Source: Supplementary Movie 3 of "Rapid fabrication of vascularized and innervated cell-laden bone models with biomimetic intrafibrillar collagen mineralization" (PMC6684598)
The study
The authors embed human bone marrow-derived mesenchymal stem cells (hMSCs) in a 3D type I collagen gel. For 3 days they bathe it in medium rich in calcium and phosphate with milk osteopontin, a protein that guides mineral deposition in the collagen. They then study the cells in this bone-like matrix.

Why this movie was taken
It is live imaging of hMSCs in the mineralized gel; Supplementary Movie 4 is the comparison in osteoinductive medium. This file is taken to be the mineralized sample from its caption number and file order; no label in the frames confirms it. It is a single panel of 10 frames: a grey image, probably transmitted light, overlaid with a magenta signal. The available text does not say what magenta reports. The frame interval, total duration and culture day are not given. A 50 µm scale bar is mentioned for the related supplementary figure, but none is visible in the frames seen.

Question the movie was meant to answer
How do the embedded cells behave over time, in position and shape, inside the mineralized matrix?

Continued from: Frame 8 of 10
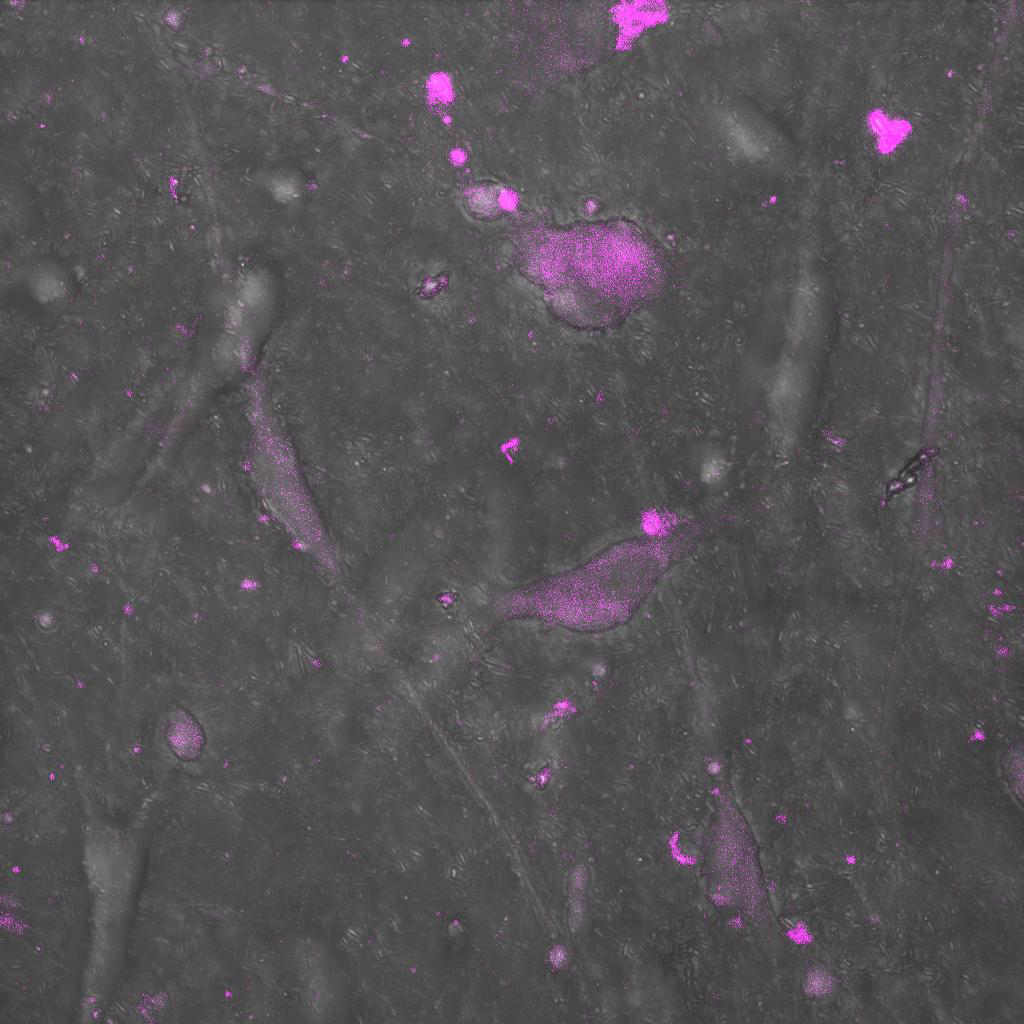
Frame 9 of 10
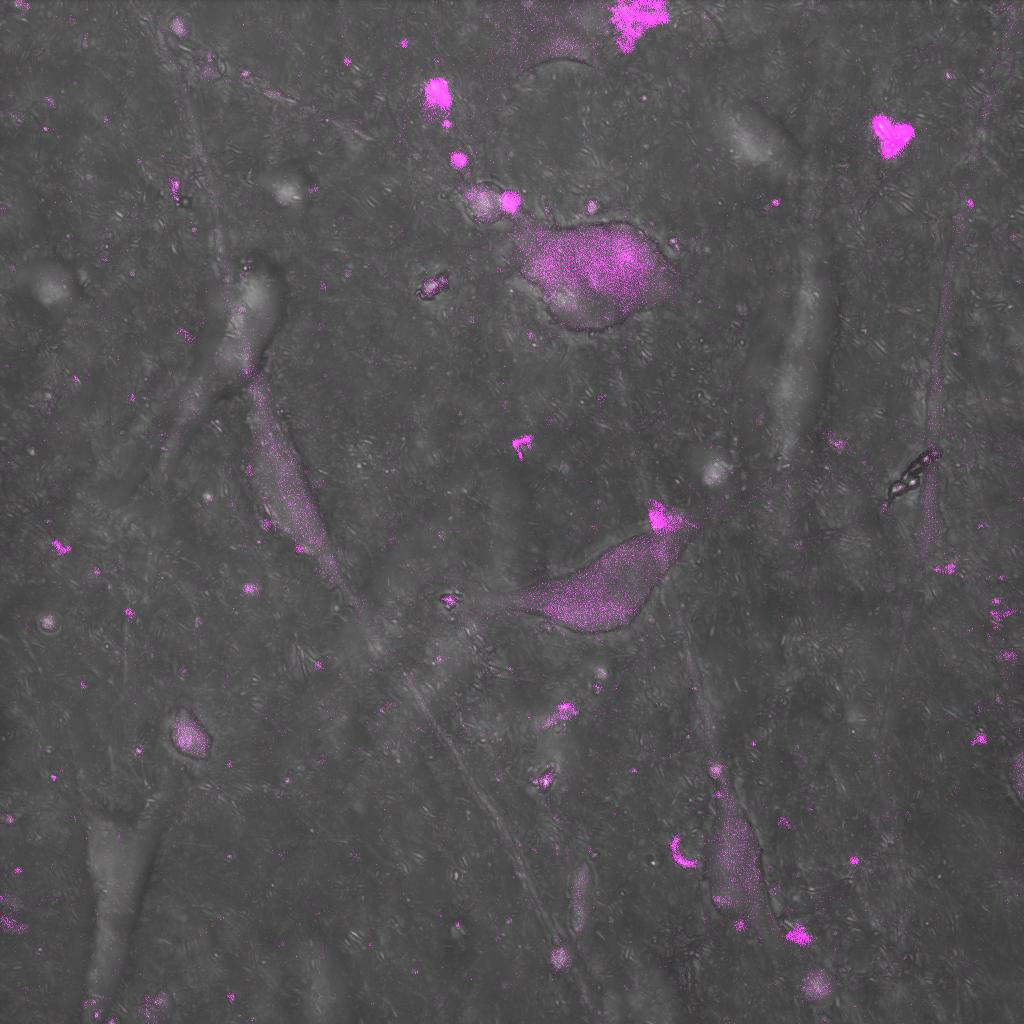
The stem cell beside the long spindle keeps drawing up its rear for a fifth interval. Its labelled body tapers further forward, leaving a longer, very thin tail trailing toward the nearly stationary particle behind it, so rear adhesions probably still hold while actomyosin pulls the cytoplasm away. The front gains little and narrows to a point as the intense body becomes angular and appears to merge with it. This step is therefore mostly rear retraction. The nucleus-like oval has faded, so its clarity last time probably owed something to focus and its forward position remains tentative.

The brighter cell exchanges scallops for a more angular outline, pushing a short corner outward on the side away from the long spindle. Local protrusion or tension between adhesions would do this; the cell still holds its place. The small oval cell or fragment becomes pointed again, another reversible change.

The strand above the advancing cell remains faintly traceable, so it outlasts the cell's advance. The long spindle is essentially unchanged.

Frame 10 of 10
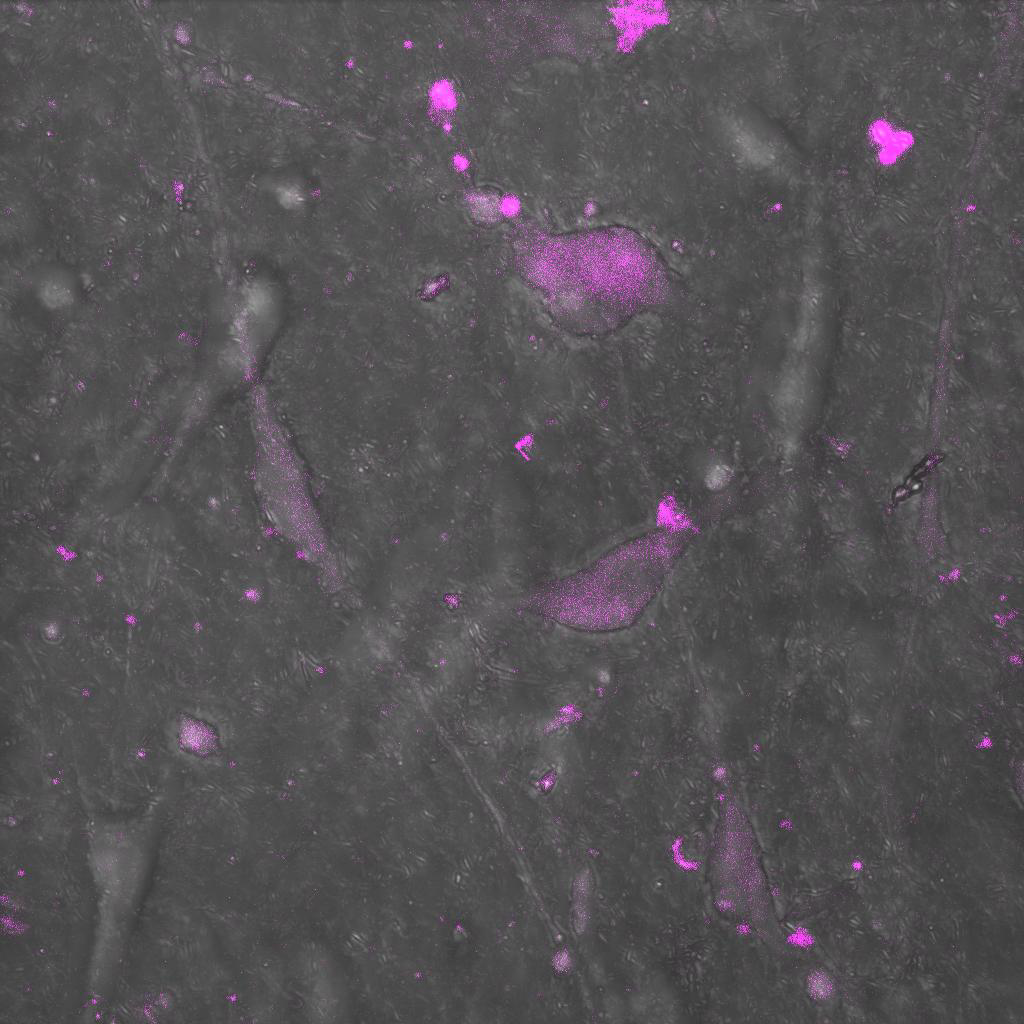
The stem cell beside the long spindle ends the movie drawing up its rear while its body barely advances. The thin labelled tail has largely faded, leaving a blunter taper, as expected if rear adhesions finally yielded to actomyosin pull. Other fine processes also dim, however, so part of this loss may be focus or bleaching. At the front, the intense body shifts outward against its neighbours, and a faint, broad labelled extension still lies beyond it, toward the deep elongated cell. That suggests the cell is probing ahead out of plane, beyond the sharp tip.

The brighter cell withdraws its short corner and rounds that shoulder, while its opposite upper edge becomes concave; the nucleus-like oval stays put. The small pointed cell or fragment shortens into a compact, angular body. The long spindle holds its position.

Over the movie, the matrix permits reversible edge remodelling and one slow, sub-cell-length advance. Without a confirmed sample or time scale, mineral's effect on these behaviours cannot be judged.

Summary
Human mesenchymal stem cells in the collagen gel hold spread, three-dimensional shapes, probably by balancing actomyosin traction against fibril adhesion. Only frame numbers give timing. The long spindle stays in place throughout, although its labelled taper and fine processes fade and reappear, probably with focus. The brightest compact cell also holds its site. Its edge passes from pointed to smooth (frame 2), lobed (frames 3–4), smoother (5–7), scalloped (8), angular (9) and rounded (10), which suggests repeated local protrusion and contraction. Cell label dims by roughly a fifth to a quarter over the movie in cells that otherwise differ, so bleaching is likelier than a shared physiological change.

The compact cell beside the spindle behaves differently. It rounds in frame 2, extends one end in frames 3–4, then draws in its rear from frame 5. A tail forms by frame 8, thins in frame 9 and has largely faded by frame 10, when the body's advance has slowed. Relative to nearby particles, its body ends roughly half its starting length ahead. Front adhesion, rear contraction and delayed rear release would explain this sequence; in other cells in 3D matrix, RhoA–ROCK signalling drives rear retraction (PMC6863396). Neither adhesions nor myosin are labelled here. The surrounding gel meanwhile shifts unevenly.

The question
The movie answers partly. Embedded cells mostly keep their positions while changing shape, and one clearly advances by less than its own length. Frames 1, 3, 6, 8 and 10 show that advance, and frames 2–4 and 8–10 show the brighter cell's reversible edge changes. Other cells may also be active: a deep unlabelled cell at the spindle's upper pole rounds between frames 2 and 3, a cell at one field edge separates from an intense body in the same interval and then blurs, and a cell at another edge draws away from a neighbouring particle and has almost left view by frame 10. Drift, focus and a single plane limit that evidence. Speed cannot be calculated, and viability is not tested directly.

In the comparison movie, from osteoinductive medium, one cell lengthens a thin process and moves most of a body length, while larger neighbours stay put. Both fields therefore contain a moving cell among mostly stationary ones, and this pair gives no sign that mineral arrests movement. With one field each, no confirmed time scale and no confirmed sample identity, mineral's effect remains unknown.

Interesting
Neighbouring compact cells use similar space differently: one advances while the other only remodels its margin. Local pore size, adhesion or cell state could decide this; in other collagen gels, bundled, locally stiff fibrils stabilise adhesions while pliable ones favour their retraction (PMC4643399). The difference is clear, its cause is not. Three-dimensional tracking with actin, adhesion and fibre imaging, plus myosin inhibition, would test it.

The gel deforms unevenly. Particles between the compact cells travel further than one behind the advancing cell, and regions of matrix differ in net sideways shift by up to about a fifth of that cell's length. The gel in the comparison movie moves far less and more evenly. Cell traction, settling, handling or loose particles could contribute; I am fairly sure of the unevenness, but not of its source. Embedded beads, cell-free gels and reversible myosin inhibition would separate these.

A row of intense bodies leading to the brighter cell keeps much the same order and spacing from frame 1 to frame 10. They could be swellings on a fine process, membrane remnants left on fibres or mineral deposits. Their persistence is clear, their identity is a guess. Membrane and mineral dyes, followed by electron microscopy of the same site, could identify them.

